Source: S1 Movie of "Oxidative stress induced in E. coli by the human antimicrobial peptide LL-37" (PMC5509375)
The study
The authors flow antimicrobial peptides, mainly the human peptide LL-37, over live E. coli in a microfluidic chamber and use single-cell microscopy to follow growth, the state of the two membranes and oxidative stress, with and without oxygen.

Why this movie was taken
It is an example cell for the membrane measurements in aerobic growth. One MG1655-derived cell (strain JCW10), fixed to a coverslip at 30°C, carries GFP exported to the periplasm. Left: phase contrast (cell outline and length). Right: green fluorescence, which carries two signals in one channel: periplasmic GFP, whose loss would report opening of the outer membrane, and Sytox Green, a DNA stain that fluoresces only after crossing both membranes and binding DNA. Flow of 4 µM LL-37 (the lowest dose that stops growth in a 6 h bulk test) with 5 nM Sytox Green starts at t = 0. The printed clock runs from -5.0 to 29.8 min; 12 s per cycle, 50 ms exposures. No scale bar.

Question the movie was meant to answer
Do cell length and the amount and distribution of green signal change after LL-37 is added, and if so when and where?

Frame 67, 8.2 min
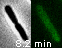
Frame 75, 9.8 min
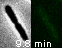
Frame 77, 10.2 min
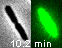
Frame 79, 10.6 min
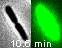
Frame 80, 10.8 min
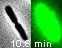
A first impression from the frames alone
Periplasmic GFP leaves in two steps with a pause between. Seen: GFP falls to a little over half between about 6.4 and 7.0 min, holds nearly level to about 8.2-8.4 min, then halves again by about 9.0 min and fades further. Both halves and both poles dim together. Established: a persistent pore into flowing medium should give continued decay, and constant-exposure bleaching should not pause. Inference: the outer membrane may open, partly close or clog, then reopen. Alternatives are two GFP pools (one freely mobile, one retained) or a focus-dependent intensity change.

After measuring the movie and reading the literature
Periplasmic GFP leaks out in two bursts
In the one bacterium filmed, a fluorescent protein held between its two membranes escaped in two bursts of about half a minute each after LL-37 was added, with about 1.2 minutes of very slow loss between them; why the loss paused is untested.

The test that would settle this, whether the outer membrane is closed during the pause, cannot be run: no small dye or labelled peptide was imaged, and 1 of 1 available cells carries periplasmic GFP. The other four movies do not. What follows describes that one septating cell.

LL-37 must cross the outer membrane of E. coli before the inner one, and escape of periplasmic GFP reports the first breach. GFP holds near 98 grey levels, sags to 88 by 6.4 min, drops to 55 by 7.0, stays at 53-55 for seven frames to 8.2, then drops to 24 by 9.0 min. A two-step curve is favoured by more than 20 BIC units over a single step, exponential or ramp. Allowing for my choice of the flat stretch, smooth decay with noise gives one as flat with p=0.0005, and the shelf survives nine mask and background choices. Four segments of the cell step together, so one daughter did not simply empty before the other. 

Several measurements limit this. Light from a neighbouring cell is steady through step 1 but falls in step 2, so a lamp contribution to step 2 is not excluded. During the shelf a small central, Sytox-like signal appears and the original GFP pattern declines by perhaps 10% per min, so loss slows strongly but need not stop. The plateau image is slightly narrower and less pole-rich than before. My length trace does not show the recovery visible in the authors' plot.

The cause is untested. A fixed hole into flowing medium should keep draining a mobile pool, and light lost in the two bursts has indistinguishable width and pole enrichment. That favours a leak that largely closed and reopened, or two successive breaches. A second periplasmic pool, freed only by a larger breach, fits nearly as well.

Figure 1B plots the same cell, and its enlarged green trace has the same shelf; this confirms the movie's display is faithful but is not an independent recording. The text says loss completes in 2-3 min and, in the passages read and words searched, does not mention a pause. S6 Fig, also opened, has no GFP.

The nearest opened paper is the source itself; only measuring and naming the pause is new. A later LL-37 paper found no lasting barrier to Sytox Orange after an hour of peptide, which does not address one minute. A melittin paper with 're-sealing' in its title could not be opened and may cover this kind of event. The finding is real in one cell, modest, and says nothing about how often it happens.

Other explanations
1. Two periplasmic GFP pools, one retained until a larger breach (about 28%). For: needs no closure. Against: both lost pools look alike, but two pools with the same distribution are not excluded. A purely cytoplasmic second pool is disfavoured: the second loss is wide and pole-rich.
2. Slow Sytox or other central signal offsetting continued GFP loss (about 12%). For: the central component does rise in the plateau. Against: it is about 3% of the starting mean, too small to hide loss at 0.77/min, and the starting-pattern coefficient alone also shows the shelf. The 10.0 min template may be clipped, so this is a rough test.
3. Many small closed compartments emptying at two times (about 8%). For: not resolved. Against: large-scale daughter or pole compartments are excluded by synchrony.
4. Focus, lamp or display (about 7%). For: neighbour light falls in step 2. Against: neighbour steady in step 1, phase sharpness steady, pole and centre drop together, and the authors' plotted trace has the same kink, though that trace comes from the same recording and is not independent of lamp or focus.

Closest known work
Nearest opened: PMC5509375, the source (read in part, Fig 1 viewed). Same cell and same trace; left as new is only the measurement and naming of the pause, which the paper plots but does not discuss in what I read.
PMC6338858 (opened, passages): same laboratory and LL-37; asks about membrane resealing. After 1 h of LL-37, Sytox Orange entered at once, which goes against lasting resealing under flow but does not test a one-minute pause before inner-membrane opening.
PMC13420454 (opened, passages): loss of periplasmic mScarlet for many peptides including LL-37 at about 1 min resolution; no two-step outer-membrane loss in the passages read.
Not opened: Yang, Choi, Weisshaar 2018, titled 'Melittin-induced permeabilization, re-sealing, and re-permeabilization of E. coli membranes', known only from a reference list (guessed ids failed). Probably the closest in kind; differs at least in peptide. Sochacki 2011, LL-37, also not opened.

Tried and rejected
Smooth one-step decay. Daughter-by-daughter emptying. Saturation and repeated frames. Dependence on mask or background: shelf present in 9 of 9 choices. Wholly cytoplasmic second pool. My earlier phrase that S2 shows stable green signal was wrong: its CellROX signal rises and then falls. My movie-based length test failed to confirm recovery; clipping and the clock limit it. Bright phase spots during the plateau are uninterpretable at the mask edge. Mixing early and late images frame by frame was unstable.

